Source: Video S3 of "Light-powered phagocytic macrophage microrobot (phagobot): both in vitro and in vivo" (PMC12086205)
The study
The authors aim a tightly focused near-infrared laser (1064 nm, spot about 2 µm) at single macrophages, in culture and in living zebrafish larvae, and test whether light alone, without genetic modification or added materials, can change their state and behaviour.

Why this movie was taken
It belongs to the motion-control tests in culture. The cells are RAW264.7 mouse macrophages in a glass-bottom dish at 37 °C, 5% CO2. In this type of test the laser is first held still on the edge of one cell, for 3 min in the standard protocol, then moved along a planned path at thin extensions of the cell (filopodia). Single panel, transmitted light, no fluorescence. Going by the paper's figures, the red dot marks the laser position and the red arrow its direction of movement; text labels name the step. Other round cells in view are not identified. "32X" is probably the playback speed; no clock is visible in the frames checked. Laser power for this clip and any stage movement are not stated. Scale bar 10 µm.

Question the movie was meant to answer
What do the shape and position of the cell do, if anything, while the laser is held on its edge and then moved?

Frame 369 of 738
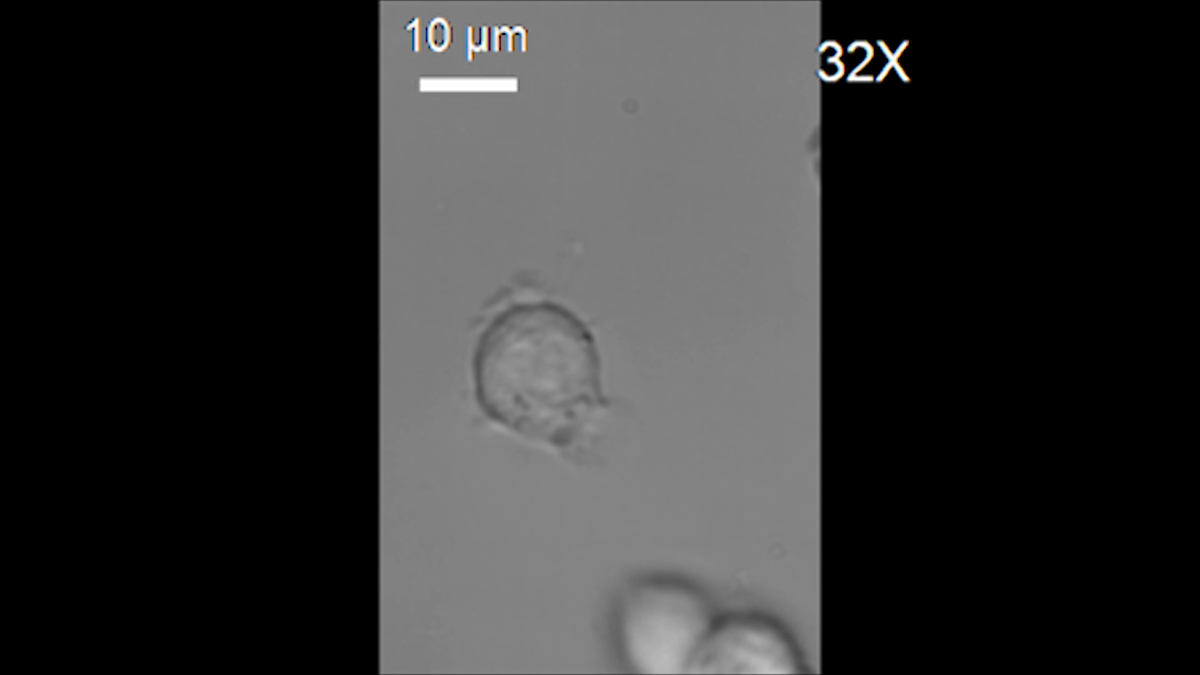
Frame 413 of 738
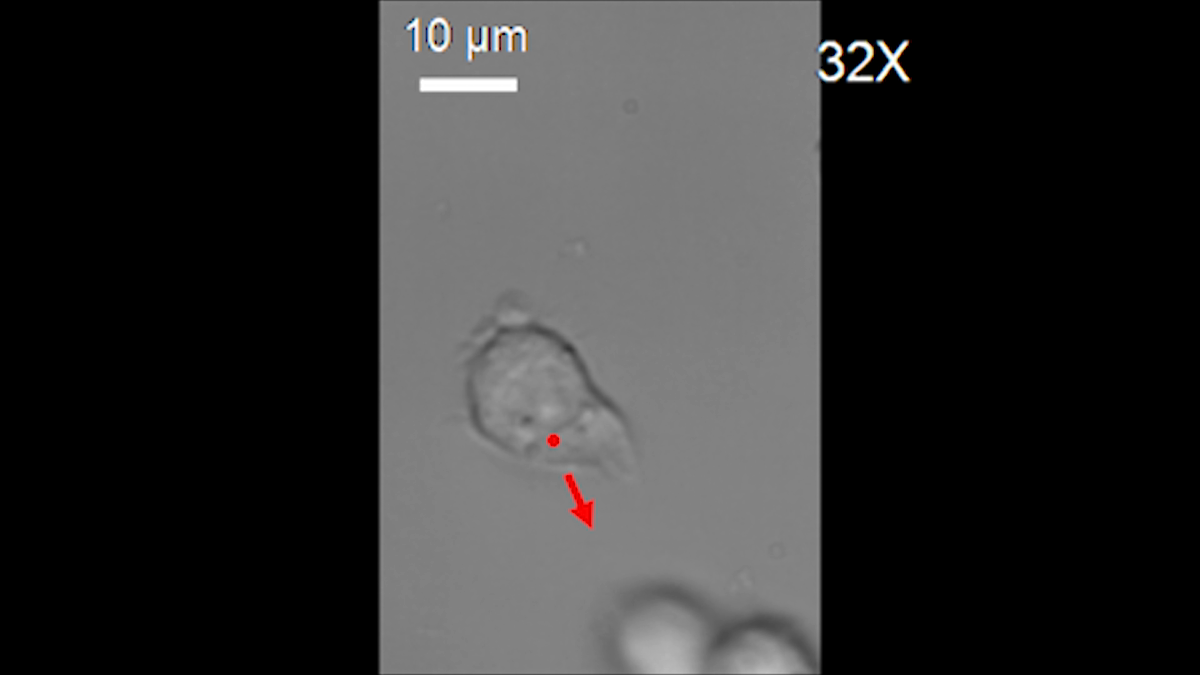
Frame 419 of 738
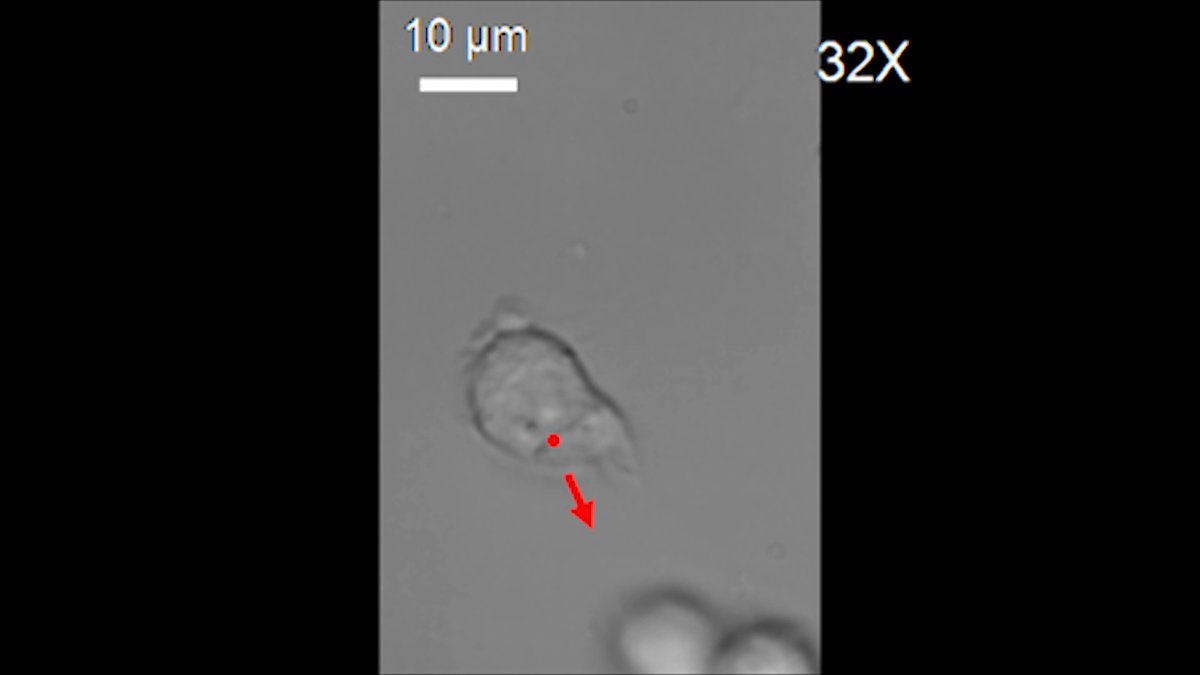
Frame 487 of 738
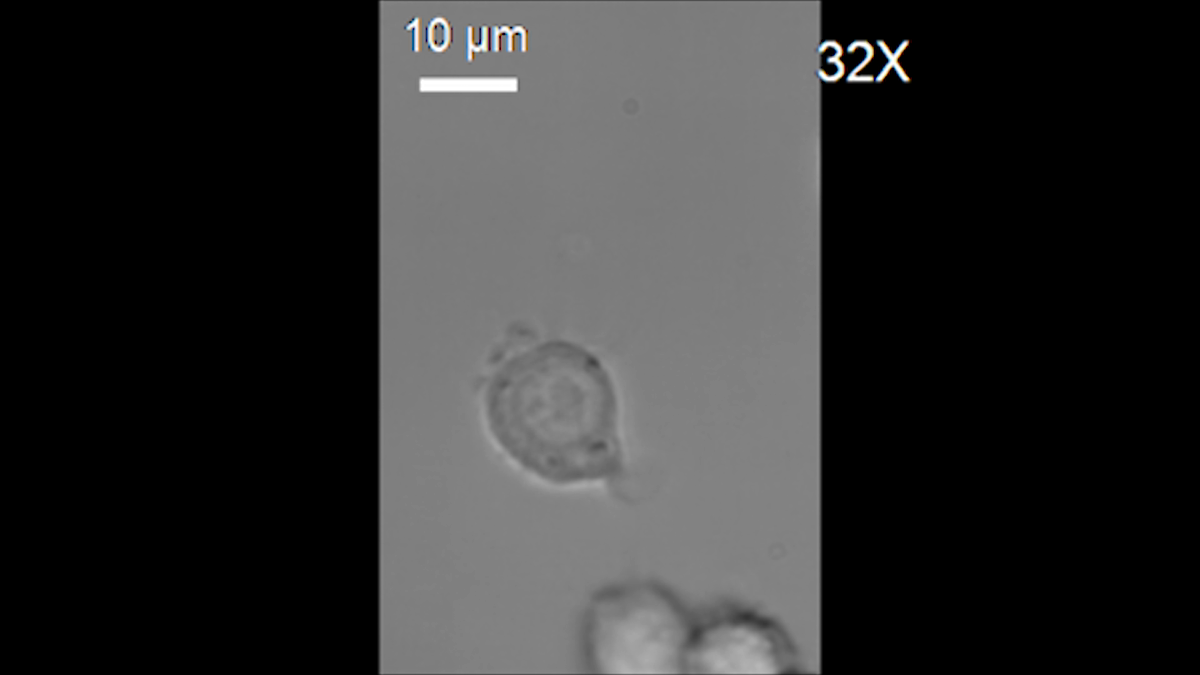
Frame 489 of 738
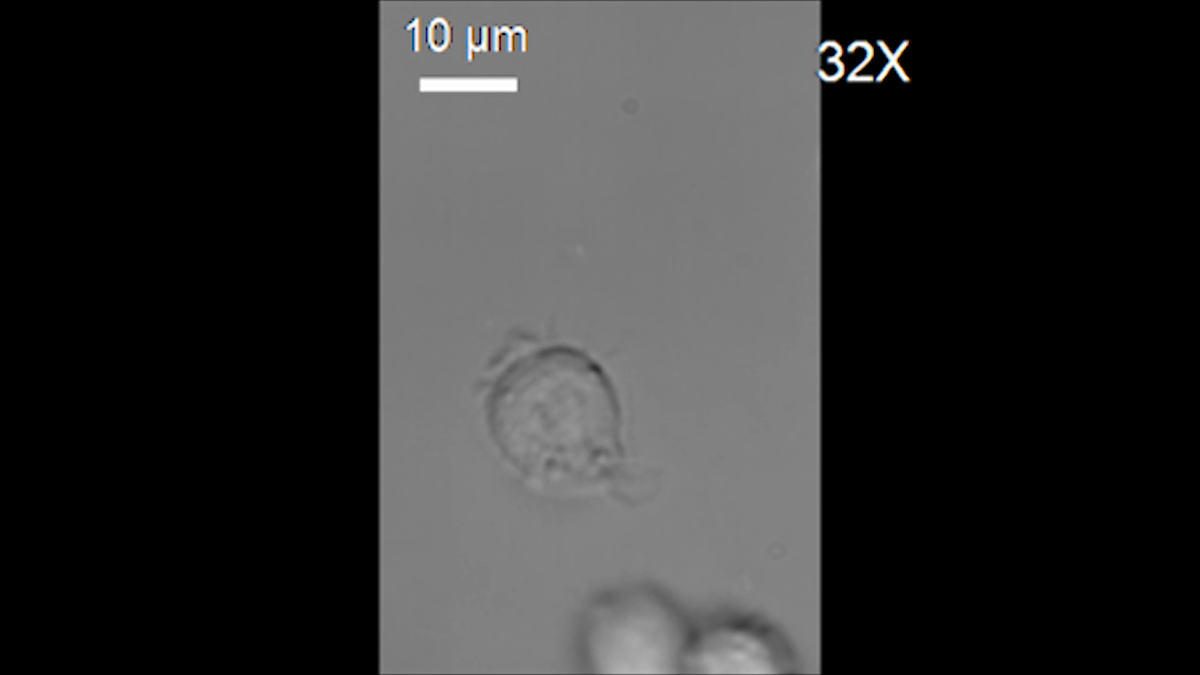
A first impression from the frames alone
The broad lobe is present while the marker is shown and narrows within about a dozen frames of its removal. Seen: the lobe fills out from 376 to 413 and is still broad at 419 with the marker on. The marker is gone by about 425. By 433 the front has already tapered, and by 452-471 only one or two thin fibres remain while the body closes in. Inference: local light may support branched-actin protrusion or restrain contraction, so its removal lets actomyosin tension win. This off-transition is a tighter test than net travel because it has a clear before and after. Caveats: an ordinary protrusion-retraction cycle looks the same, the lamella existed before the marker returned, other fronts grew unmarked (300-323, 489-509), and the overlay may not track the laser exactly.

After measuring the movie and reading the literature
Lobe narrowing is real; laser-off link is unsupported
In one macrophage the broad front narrows just after a red laser symbol disappears from the video, but that symbol is a caption rather than a record of the laser, and where the paper does state that the laser was off the protrusions grew instead.

The first reader saw the broad front of a macrophage fill out while a red laser symbol was on screen and taper once it vanished, and suggested that local light holds the lobe open. No shutter log, sham transition or actin image exists, so the cause cannot be tested directly.

The shape change is real, in one event in one cell. The symbol is present from 377 to 423 and absent from 425. Front area rises from about 33 to 52 um2 and falls to 41 by 445-459; the chord 10 um from the cell centre goes from 2.5 to 9.4 um and to about 4 um by 453. No splice or focus jump falls at the change. It is not a whole-front collapse: the tip reaches slightly further meanwhile, so the sheet goes and the fibres stay. Closer to the body the front widens again after 455, partly from a focus change.

The link to light is not supported. The symbol never moves within a window although the laser is said to, so it is a caption. Fig. 3c shows this cell with its tapered front, by eye frames 463-479, and the beam drawn on the remaining filopodium: the authors depict light on at a time the movie has no symbol. The supplement says the laser is continuously directed at the pseudopodia. In S2 the symbols come in windows of about 76 frames, an editing rhythm.

Of six usable removals in three cells, one is followed by narrowing. Removal at 243 here is followed by growth. In S2 fronts form or persist after 153, 307 and 457, judged by eye. In S1, with a written 'laser off', protrusions lengthen by 2-3.6 um. The paper's own stated laser-off data agree: pseudopod number rises from 2 to 5 after off in Fig. 1c, and the 60 mW cell in Fig. S3a has broad protrusions only in the laser-off panels. Those are activation tests, not navigation.

The likeliest account, inferred, is a protrusion-retraction event of the kind that occurs without any laser (PMC3914813). The main rival is that a beam moved outward drew the front to a point, as Fig. 3c and Fig. S4 would suggest. In neurons and fibroblasts with known laser timing, advance largely persists after the beam stops (PMC9954793).

Limits: figure panels matched by eye, figure marks may be schematic, frame rate unknown, few events. The useful lesson is that these symbols are not a laser record.

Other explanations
1) The laser stayed on and moved out to the filopodium, drawing the front to a point by optical force or heat: about 22%. For: Fig. 3c beam on the fibre tip; Fig. S4 60 mW cell at 30-90 min has the dot on a narrow extension; text claims filopodia are pulled; reach grew while the web narrowed. Against: one event, true beam position unknown, figure marks may be schematic. 2) Light holds the lobe and switching off releases it (first reader): about 5%. For: timing in 1 event. Against: 5 of 6 transitions do not narrow; Fig. 3c; Fig. 1c; Fig. S3a. 3) Focus artefact: about 3%; it affects 457-475 but there is no jump during 425-453 and inner detail stays sharp.

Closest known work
PMC9954793 (opened, passages) is nearest: timed on/off focused NIR laser on PC12 growth cones and 3T3 fibroblasts. Same: edge behaviour when the beam stops. There direction and advance persist after off, the speed gain stops, one second-round example steps back, and NIR does not switch cells between advancing and retracting. Differs: other cells, known on/off, many cells. PMC3914813 (opened, passages): lamellipodia form and collapse spontaneously in about 30 s to many minutes; same kind of event without laser. PMC10724141 and PMC12132572 (abstracts only): Rac/Rho protrusion-retraction; macrophage lamellipodia. Nothing is left as new beyond one macrophage example of unknown cause.

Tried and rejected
Body/lobe separation by opening took the lobe into the body and met the target cells after about 545; a first fixed-radius measure saturated; one script gave no output. The S1 tip shift is 84 px (3.6 um) from frame 186, but only about 50-64 px (2.1-2.8 um) from frames 162-174 to 260, because the mask lost a thin edge around 186; by frame 360 it had partly returned. Removals at 149 and 683 were not used: 149 precedes the measured range, and at 683 the cell touches its target. S4 red pixels are a particle arrow. Nominal 32X at an assumed 30 frames/s does not reproduce the figure times, so figure panels were matched by shape only.

